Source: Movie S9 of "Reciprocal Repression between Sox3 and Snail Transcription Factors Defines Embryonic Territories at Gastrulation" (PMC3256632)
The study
The authors electroporate cultured chick embryos to raise or block the function of Snail2 or Sox3 in the epiblast (the outer cell sheet), and test how this affects gene expression and cell behaviour near the primitive streak, the midline structure where cells can leave the sheet and move inside (ingression).

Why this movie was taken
It is one of a set comparing constructs with a GFP-only control. Here the left epiblast of a stage HH2 embryo received GFP plus a truncated, dominant-negative Sox3 (DN-Sox3), meant to block Sox3 function. Green is GFP, marking electroporated cells; it does not report Sox3 or Snail2 levels. Unlabelled cells are dark. Single panel, inverted confocal, 38°C. Filming began 6 h after electroporation (HH3+), one image every 10 min for 8 h. No clock, scale bar or labels in the frames shown; the streak and embryo orientation are not marked.

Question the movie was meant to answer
How do epiblast cells near the primitive streak move when Sox3 function is blocked, and does their ingression differ from control?

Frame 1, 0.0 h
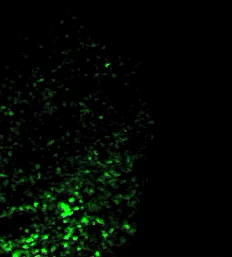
The epiblast of the early chick embryo is an epithelial sheet whose cells converge on the primitive streak. There, some lose their epithelial character, breach the basement membrane and ingress to form mesoderm and endoderm, while those that stay outside contribute to ectoderm. In chick, Snail2 is associated with ingressing cells and promotes the epithelial-to-mesenchymal transition, whereas Sox3 is typical of epiblast that stays epithelial and later becomes neural. The experiment probes whether Sox3 function helps hold cells in the sheet: if so, DN-Sox3 could let them ingress more readily or in places where they normally would not.

At the start, about 6 h after electroporation, the construct is being expressed in a scattered mosaic of the left epiblast. GFP varies widely from cell to cell, probably reflecting uneven plasmid uptake, and the brightest cells and a compact cluster are concentrated toward one end of the domain. Most labelled cells are separate small spots with dark, unlabelled neighbours between them. The population stops at a ragged border facing an unlabelled expanse; this may lie near the midline, since only the left side was targeted, but it could simply be the limit of electroporation. One frame cannot show movement, or whether any cell has already left the sheet.

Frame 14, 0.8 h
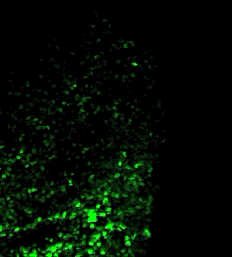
The DN-Sox3 epiblast is moving as a coherent sheet toward its ragged border, as expected if the streak lies on that side. The compact cluster, its satellite cells and the row trailing behind it advance steadily together and largely keep their neighbours, so these cells are being carried within an epithelium rather than migrating individually.

The advance is uneven. Interior cells travel roughly twice as far as those at the border, narrowing the gap between them. Uniform embryo or stage drift could add to the shift but could not produce this difference. The tissue is probably compressing or converging as it nears the midline, and some border cells may also be leaving the sheet, though no individual ingression can be followed here. The slower border makes a nearby streak more plausible, without proving it.

Many dim cells now show more GFP, probably because the reporter is still accumulating. So far, nothing distinguishes a Sox3 effect from normal convergence.

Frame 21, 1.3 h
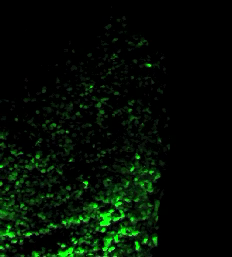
The DN-Sox3 epiblast keeps converging on its border, and the tissue is now also turning to flow along that border. The speed gradient persists: cells deep in the domain travel more than twice as far as many border cells, with the compact cluster in between, so the gap between cluster and border shrinks by about a tenth. Border cells also shift toward the brightly labelled end almost as far as they move inward, whereas cells at the opposite, sparse end shift little along that axis. The sheet is therefore narrowing and apparently lengthening. Whole-embryo drift could contribute, but not these differences.

In normal chick gastrulation, cell rearrangement and ingression at the streak both shape such flows; either could absorb cells here. Some border cells form a narrow, aligned strip, consistent with crowding there. The cluster and its neighbours still travel together, and no labelled cells appear beyond the border, so there is no sign of widespread premature dispersal. Loss from the sheet remains unresolved, and a DN-Sox3 effect cannot be judged without the control.

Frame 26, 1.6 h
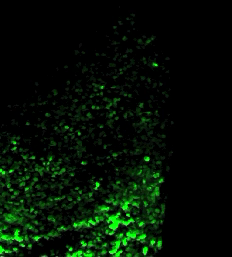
The DN-Sox3 epiblast is still converging toward its border and lengthening along it. Interior cells advance two to three times as far as border cells, and the compact cluster moves at an intermediate rate, closing roughly another tenth of its distance to the border. Cells near the sparse end barely shift along the border, while those near the brightly labelled end move farther out, so the two ends separate slightly.

Cells are also changing neighbours locally. The looped group beside the cluster breaks up and its dark gap closes, while the row behind catches up with the cluster. This qualifies my earlier view that the neighbourhood was largely preserved: the sheet remains coherent, but cells probably intercalate within it, as known in chick gastrulation. Depth changes or overlap could also contribute.

One bright cell near the border looks rounder, perhaps preparing to divide; it stays visible, so this is not evidence of ingression. No labelled cells spread beyond the border, and a Sox3-specific effect remains unproven.

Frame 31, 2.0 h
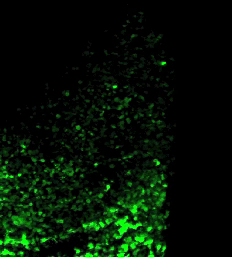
The DN-Sox3 epiblast keeps flowing toward its border, and tissue now piles up mainly in the last few cell widths before it. Border cells advance less than half as far as cells just behind them: the bright border-side cell at the sparse end and the rounded cell each lose about a third of their gap to the edge. This sharp slowing would fit a streak that absorbs cells by ingression, but crowding within the sheet would look the same. Farther back, the row, the cluster and the deepest labelled cells near the bright end move at nearly equal speeds, so the gradient I described across the whole interior is too simple.

The cluster and row hold their arrangement, so the earlier neighbour exchange was local or brief. The rounded cell first shows a dark centre, then becomes a lopsided, possibly two-lobed body. It may be dividing, as epiblast cells do when they round up at the apical surface, but two daughters are not resolved. No labelled cells spread past the border, so DN-Sox3 still shows no clear effect on dispersal.

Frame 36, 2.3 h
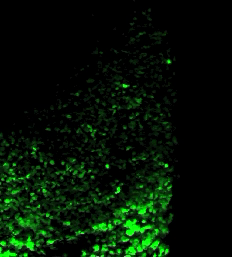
The DN-Sox3 epiblast is narrowing toward the border and lengthening along it, and the extension now reaches both ends. Border cells at the sparse end shift outward while those at the bright end move the opposite way, stretching the distance between them by 2 to 3%. Convergence paired with extension fits neighbour exchange driving streak elongation, although a large-scale tissue flow could carry the cells similarly.

The inward flow also varies along the border. Mid-domain cells and the row advance nearly twice as far as cells across the dark strip at the bright end, so the sheet is shearing there. My earlier picture of equal interior speeds near that end therefore no longer holds.

The dark-centred group deeper in the sheet opens into separate cells, probably through local rearrangement. The lopsided border-side cell shrinks to one compact spot without resolved daughters, weakening the case for division; apical constriction, sinking or a focus change remain possible. No labelled cells spread past the border.

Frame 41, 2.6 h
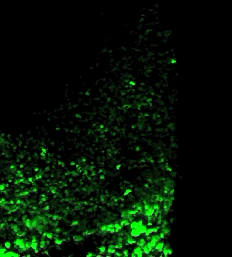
The DN-Sox3 epiblast keeps converging, and its inward flow is now clearly fastest in the middle of the domain. Cells there advance roughly twice as far as the compact cluster, while the border itself barely moves, so the sheet is both compressing toward the edge and shearing beside the bright end. The bright elongated cell just ahead of the cluster tilts toward the border in the direction this shear would turn it, probably being rotated passively, although active reshaping is possible.

Extension continues: cells nearer the sparse end shift outward and those around the cluster drift the other way.

The bright sparse-end cell has almost reached the edge but remains visible. The formerly rounded border cell dims and thins, which keeps sinking or ingression possible; a focus change would look the same. Cells keep arriving at a nearly stationary border without spreading past it, consistent with either packing or removal at a streak. Nothing yet sets DN-Sox3 apart from normal convergence.

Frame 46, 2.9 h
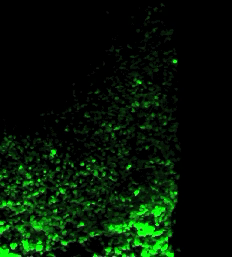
The DN-Sox3 epiblast keeps converging, but its middle now moves more like a plug: cells deep in the domain and the elongated cell ahead of the cluster advance almost equally, while the border-side cell at the sparse end moves about a fifth as far. Compression is therefore concentrated in the last cell widths, where ingression or packing could take up arriving cells.

The cluster, its row and the deep cells near the bright end travel together at roughly two-thirds of mid-domain speed, so shear persists between the two streams. The bright patch just ahead of the cluster moves with the faster stream and closes about a third of its gap to the edge. The elongated cell becomes shorter and steeper, opposite to what this shear should do, so I no longer favour passive rotation; reshaping or a depth change is more likely.

The sparse-end cell is now rounded at the edge but still visible, so its ingression is not shown. Labelled cells still do not spread past the border, leaving any DN-Sox3 effect unresolved.

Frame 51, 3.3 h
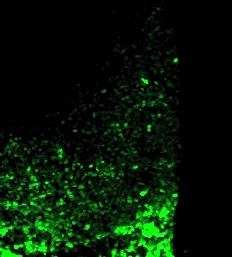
The DN-Sox3 epiblast keeps converging on a border that barely moves, but compression now reaches deeper into the sheet. Cells deep in mid-domain advance fastest, the elongated cell ahead of the cluster covers about three-quarters of that distance and the cluster about two-thirds. The plug-like motion I described at 2.9 h was therefore brief. Slight outward shifts at both ends continue the extension.

A dim cell midway toward the border rounds up and brightens, then becomes two touching spots aligned along the border. This is the best candidate so far for division: epiblast cells are known to round up apically before dividing. A bright deeper cell also becomes a ragged pair, but division, fragmentation and separating neighbours all remain possible.

Two faint specks lie beyond the border, and one moves farther out. They could be the first labelled cells below or past the streak, or just debris; there is no broad dispersal, and the sparse-end cell is still visible at the edge.

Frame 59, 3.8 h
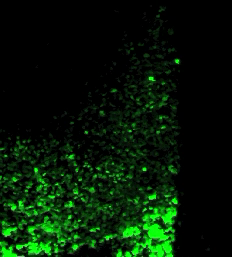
The DN-Sox3 epiblast keeps converging and extending, and tissue along the border is now clearly sliding lengthwise. Border cells toward the bright end barely move inward but shift along the edge well ahead of the sparse-end cell, stretching the border between them by about 3%. Deep mid-domain cells still advance fastest, about twice as far as the cluster, and the row behind begins to catch up with the cluster, so compression reaches that stream too.

The two touching spots midway to the border separate to roughly twice their spacing, dim and travel on with the sheet, strengthening the case for division. The deeper ragged pair draws back into one compact body, making division less likely there.

Beyond the border, one faint speck moves steadily outward, faster than the sheet, and a few others appear. They could be labelled mesoderm cells leaving the streak, but they remain few and dim, and similar specks lie outside the domain's opposite margin, so debris or noise is not excluded.

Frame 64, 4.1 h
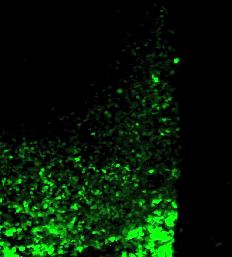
The DN-Sox3 epiblast is still converging while its border lengthens. Most mid-domain cells, including one only a few cell widths from the edge, advance at nearly equal speed. Border cells there barely move inward but slide toward the bright end, while the sparse-end cell stays put, stretching the edge between them by 3 to 4%. Convergence is thus again taken up mainly close to the border, by packing or ingression. Nearer the sparse end, slowing starts farther back. A bright cell there and a deeper one become two-lobed, possibly through division or reshaping.

Two faint specks beyond the border travel outward together, at over one and a half times the sheet's speed. A speck outside the opposite margin also seems to move away, against the epiblast flow. Specks there therefore argue less strongly for noise than I suggested: mesoderm is known to migrate away from the streak on both sides. These are probably a few ingressed cells, but drifting debris remains possible, and such sparse emigration shows no DN-Sox3 effect without the control.

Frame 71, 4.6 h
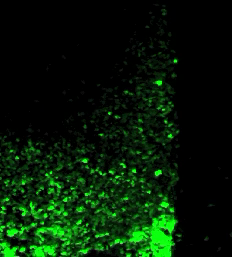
The DN-Sox3 epiblast is still feeding cells toward the border, and labelled cells are now probably leaving the streak on both sides. Specks become more numerous beyond the border and also past the opposite margin. The few I can follow move outward at about three times the sheet's speed, and two on the electroporated side travel together against the epiblast flow. Opposed, directed paths suit mesoderm migrating beneath the sheet and make debris or noise less likely. They remain sparse, and without the control they may be normal ingression.

Mid-domain cells advance while border cells edge slightly backward and slide toward the bright end, so arriving neighbours crowd together at the edge. The sparse-end border cell shrinks steadily, consistent with apical constriction or sinking.

Deeper in the sheet, two cells resolve into separating pairs, probably dividing. A cell beside the bright end rounds up, then becomes two-lobed, suggesting another division. The bright two-lobed cell near the sparse end draws back into one body, weakening the case for division there.

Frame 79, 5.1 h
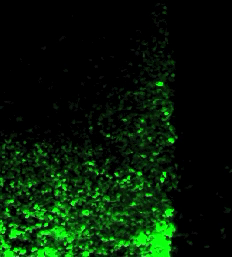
The DN-Sox3 epiblast loses its clearest border cell from view: the bright sparse-end cell shrinks and fades step by step, leaving no distinct bright cell while neighbours stay visible. This is the best candidate so far for ingression, probably by apical constriction and sinking, although loss of GFP or cell death could look similar.

A bright cell close to the border elongates, pinches into two lobes and separates into a matched pair that travels on together, the most convincing division in the movie. The pair lies roughly along the border, so division there could add to tissue lengthening.

Mid-domain cells still advance while the border stays put or slips slightly back. Border-side cells toward the bright end slide along it, outpacing those near the sparse end, so convergence and extension continue.

Outlying specks become more numerous on both sides. One beyond the border keeps moving outward at about three times sheet speed, and one on the electroporated side runs against the epiblast flow, strengthening the case for migrating mesoderm. Whether DN-Sox3 increases this exit remains unresolved without the control.

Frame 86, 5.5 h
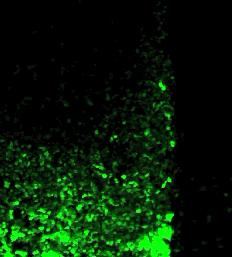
The DN-Sox3 epiblast is dividing while it converges, and labelled cells are streaming the opposite way past its far margin. Toward the sparse end, a dim cell rounds up and brightens, elongates, then splits into two smaller, dimmer bodies, as expected for apical rounding followed by cytokinesis. A brighter cell nearer the border rounds up too and has just become two-lobed, so it is probably dividing. The earlier matched pair separates further but tilts away from the border axis, and the new pair lies mostly across that axis, weakening my suggestion that oriented division lengthens the tissue. In other work on chick epiblast, mitotic rounding loosens contact with neighbours, so cells can intercalate between the daughters (PMC7511600), which may be its role here.

Mid-domain cells still advance while border cells hardly move inward and slide toward the bright end, stretching the edge by about 2%.

The dim cells past the opposite margin increase by more than half and together travel away from the border, at about three times the sheet's inward speed and obliquely toward the sparse end. A shared reverse flow is hard to explain by debris and fits ingressed mesoderm migrating beneath the sheet. Normal ingression would give this too, so no DN-Sox3 effect is distinguishable.

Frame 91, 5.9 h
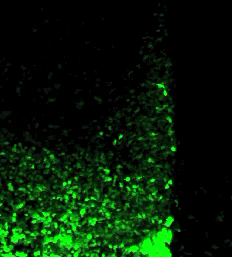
The DN-Sox3 epiblast keeps dividing as it converges. The two-lobed cell near the border at the sparse end resolves into two bodies, so it has probably divided. Closer to the bright end, a compact cell becomes a dimmer pair aligned with the inward flow. Another, elongated cell shortens and brightens, perhaps rounding up for mitosis.

Sister positions are quickly altered. The dim pair separates to nearly twice its spacing and turns from mostly across the border axis to oblique, while the older matched pair draws closer together as it reaches the edge. Sheet movement is probably repositioning daughters, so my reading of division axes from such pairs was too firm.

Interior cells still advance several times as far as the border, which slides toward the bright end. Its sliding is uneven: some stretches lengthen while another shortens, so net extension is now slight. Past the opposite margin, the dim cells rise by roughly a third and still move away from the border, now at about twice the sheet's inward speed. This is probably ingressed mesoderm continuing to leave the streak, although rising GFP could also bring more of these cells into view.

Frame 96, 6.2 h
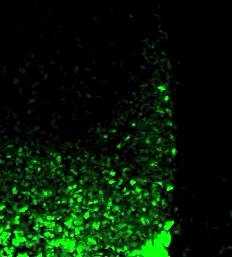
The DN-Sox3 epiblast keeps separating its recent daughter cells while the sheet flows inward. The oblique pair in mid-domain widens its gap by about half without turning much. Its leading cell stretches into a thin streak and advances almost twice as far as its sister, so local strain or intercalation is probably pulling them apart. At the sparse end, the two bodies near the border lose their link and move a third farther apart, strengthening the case for division there. Ahead of the oblique pair, a compact bright cell has appeared, perhaps another cell rounding up for mitosis.

At the edge, the older matched pair closes into one body. The sisters may be overlapping as cells crowd there, or one may be sinking; ingression of this pair is not shown. Interior cells still advance while border cells hardly move inward. The whole sheet also slides toward the bright end, which may include drift, but mainly the border's bright-end half lengthens, by about 2%. Past the opposite margin, the dim cells keep increasing and moving away from the border at about twice the sheet's inward speed, so the probable mesoderm stream is sustained. Whether DN-Sox3 enlarges it remains unresolved.

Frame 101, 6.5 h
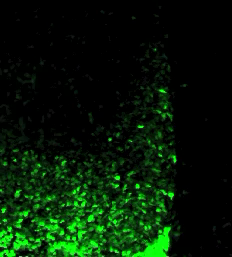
The DN-Sox3 epiblast is still converging, but its border now slides lengthwise toward the bright end much faster than before. Edge cells there move almost twice as far along the border as mid-domain cells, while hardly advancing inward. Cells near the sparse end slide less than half as far, stretching the border between them by about 7%. Extension has thus shifted away from the bright-end half, where two border cells keep their spacing, so it seems to come in local, changing bursts. Differential flow probably contributes to the half-again wider gap between the two sparse-end bodies, one of which dims as the other thins.

The compact cell ahead of the oblique pair elongates along the inward flow, which suits late mitosis or stretching; no daughters are visible. The pair itself dims and barely widens, so its rapid separation was brief. Its cells may be flattening back into the sheet or sinking.

Past the opposite margin, the dim cells still stream away from the border at about twice the sheet's inward speed, as migrating mesoderm would. One brighter speck beyond the border also shifts outward, but most there now move little away from it. Neither observation establishes a DN-Sox3 effect.

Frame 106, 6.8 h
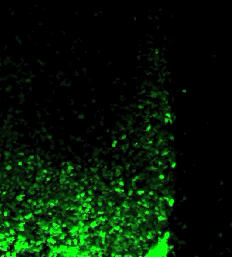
The DN-Sox3 epiblast keeps dividing as it flows toward the border. On the trailing side of mid-domain, a compact cell stays round and brightens, then becomes two touching lobes along the border axis, so it is probably finishing mitosis. Near the edge, a dim streak-like cell gathers into a bright, compact spot, as expected if it is rounding up. The cell that elongated along the flow shortens and tilts without daughters, weakening the case for late mitosis there.

The bright, thin sparse-end cell beside the border fades into a dim patch within about 10 minutes while its neighbours stay visible. Sinking out of the sheet could explain this, but so could post-mitotic flattening or a depth change.

Border and mid-domain cells now slide lengthwise at similar speeds while the sparse end lags, stretching that half of the edge by about 4%. The clearest speck beyond the border slides with them rather than outward, so it behaves like surface tissue there. Past the opposite margin, the dim cells behave differently: they move away from the border at about twice the sheet's inward speed and still increase, as mesoderm beneath the sheet would. No DN-Sox3 effect is distinguishable.

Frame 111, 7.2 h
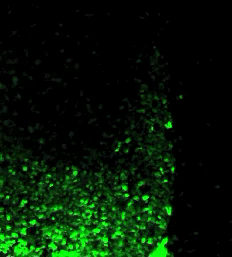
The DN-Sox3 epiblast keeps converging and sliding toward its bright end, and another of its cells has probably divided. The two-lobed cell behind mid-domain separates into two bodies that thin as they travel with the sheet, fitting cytokinesis followed by flattening. The compact cell near the edge elongates along the inward flow, then shrinks to one small spot without resolved daughters, weakening the case for mitosis there.

Interior cells still advance while border cells slip slightly backward, so crowding or removal continues at the edge. Lengthwise sliding is uneven: two bright border cells move about 10% apart, yet the stretch beyond them toward the bright end shortens. Extension here is probably redistributed locally.

The clearest speck beyond the border moves back toward it, and so does a fainter one farther out, so these are not emigrating mesoderm; stray-labelled contralateral epiblast converging on the streak would fit. The sparse-end sheet dims, which a focus shift could explain. Focus cannot explain the dim cells past the opposite margin, which keep moving away from the border at about twice the sheet's inward speed, though they no longer increase. Ingression is therefore likely, but greater ingression is not shown.

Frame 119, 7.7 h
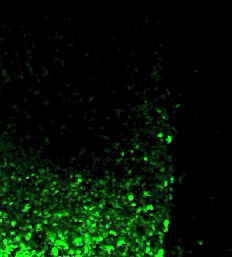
The DN-Sox3 epiblast is still converging, but its motion is now mainly lengthwise, toward the bright end. Mid-domain cells slide about twice as far as they advance inward, while border cells slide farther still and barely advance. A shift of the whole embryo could contribute, but not these differences. The sparse half of the border no longer lags: its bright cell gains on the next border cell, closing their spacing by about 8%, while the stretch beyond lengthens by 7 to 8%. Deformation is thus probably being redistributed along the edge rather than extending it steadily.

A brightening cell behind the sparse-half border cell halves the gap to it, showing continued crowding there. In mid-domain, a compact cell rounds and brightens, and nearer the sparse side a dim, elongated cell gathers into a bright spot. Both may be preparing to divide, but no daughters appear.

Faint specks beyond the border slide along with it and also draw slowly toward it, as the opposite epiblast would while converging on the same streak. Past the other margin, dim cells still move away from the border, about one and a half times as fast as the sheet advances, so probable mesoderm is still migrating outward. Neither shows a DN-Sox3 effect.

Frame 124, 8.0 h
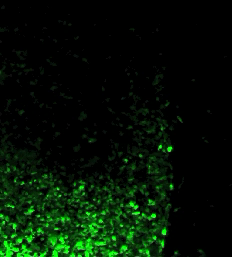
The DN-Sox3 epiblast keeps dividing while it slides toward its bright end, and labelled cells past its opposite margin are moving away from the border. The compact mid-domain cell that had rounded up becomes two touching bodies set obliquely to the border, so it has probably divided. The bright spot nearer the sparse side elongates, turns two-lobed and then dims, fitting division and flattening, though sinking is possible.

Mid-domain cells still slide over twice as far as they advance inward. The sparse-half border cell slides farther, cutting its spacing to the next edge cell by about 8%; the stretch beyond lengthens by under 3%, so deformation remains local and changing.

The dim cells past the opposite margin move away from the border together, at one and a half times the sheet's inward speed, and two travel faster still, as expected of mesoderm migrating beneath the epiblast. They drift slightly toward the bright end, so the lengthwise movement probably carries the deep layer too. Specks beyond the border mostly slide with it while drawing slightly nearer. Ingression is therefore likely, but increased ingression is not shown; isolating DN-Sox3's effect requires the GFP-only control.

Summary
The early epiblast works as a moving epithelium: cells flow to the streak, where some undergo epithelial-to-mesenchymal transition and migrate away beneath the sheet. At 0.0 h, the DN-Sox3 cells form a scattered mosaic with a ragged inner border. By 2.3 h they have converged as a coherent sheet, and that border has become straight. From about 2.6 h the border nearly stops while interior cells keep arriving, so cells must pack, intercalate, move along the edge or leave the sheet there. The bright cluster has compacted against the edge by 4.1 h. GFP probably also accumulates, so brightness alone does not measure crowding. From about 4 h, dim labelled cells stream away from the border past the sheet's opposite margin, at first about three times and later about twice as fast as the sheet advances. Their number rises from a few to about sixty by 6.8 h, then levels off. They are probably mesoderm migrating beneath the sheet. A few cells also move outward on the far side of the border between 3.3 and 5.5 h. Several cells round up and split between 5.1 and 8.0 h while the sheet flows. After about 6.5 h, motion turns increasingly lengthwise and the brightest tissue slides out of the field.

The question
DN-Sox3 cells converge collectively, meet a stationary border that is probably the streak, and then ingress and migrate away. The sparse-end border cell shrinks and fades by 5.1 h, and the authors' tracking movie carries it back from the border afterwards. Of their four tracked DN-Sox3 cells, three turn back and one slides along the border; their GFP-only tracks show the same split. One DN-Sox3 cell turns back short of the border, but so do two controls. With Sox3 overexpressed, by contrast, labelled cells pile up at the border and no comparable return stream is visible. With Snail2, cells scatter widely on both sides, far more than here. Blocking Sox3 therefore permits roughly control-like ingression and gives no visible Snail2-like mass exit. Whether ingression is slightly earlier or greater cannot be judged, because scale, labelling and display differ between movies, tracked cells were hand-picked and depth is missing. This movie also does not prove that Sox3 was blocked.

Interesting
1. Labelled cells lie beyond the border although only the left side was targeted, and they behave in two ways. Those seen at 3.3 to 5.5 h move outward faster than the sheet, as ingressed cells would; those after about 6.5 h slide along the border and draw toward it, as stray-labelled opposite epiblast would. Such cells also increase in the GFP-only movie, so DN-Sox3 need not cause them. Confidence is moderate for the motions and low for their origin. Photoconverting left-side cells and tracking them in depth, with a basement-membrane stain, would test this.

2. Daughters of probable divisions often separate and change orientation within an hour (for example, the oblique pair at 5.5 to 6.2 h). In other chick work, rounding loosens contacts and lets neighbours intercalate between daughters (PMC7511600). Confidence is moderate for separation and low for this role here. Membrane-labelled imaging with mitosis blocked would test it.

3. Flow turns lengthwise after about 6.5 h, with border and interior sliding at different, changing rates. In chick, mesoderm leaves the streak toward the front and side (PMC12578438), and the fully elongated streak later regresses (PMC7511600). The return stream leans toward the sparse end between 4.6 and 5.9 h, so that end may be anterior and the late sliding could be the start of regression, with some embryo drift added. Confidence is high for the differential motion and low for its cause. Whole-embryo imaging with a node marker and fixed reference points, compared with controls, would separate them.

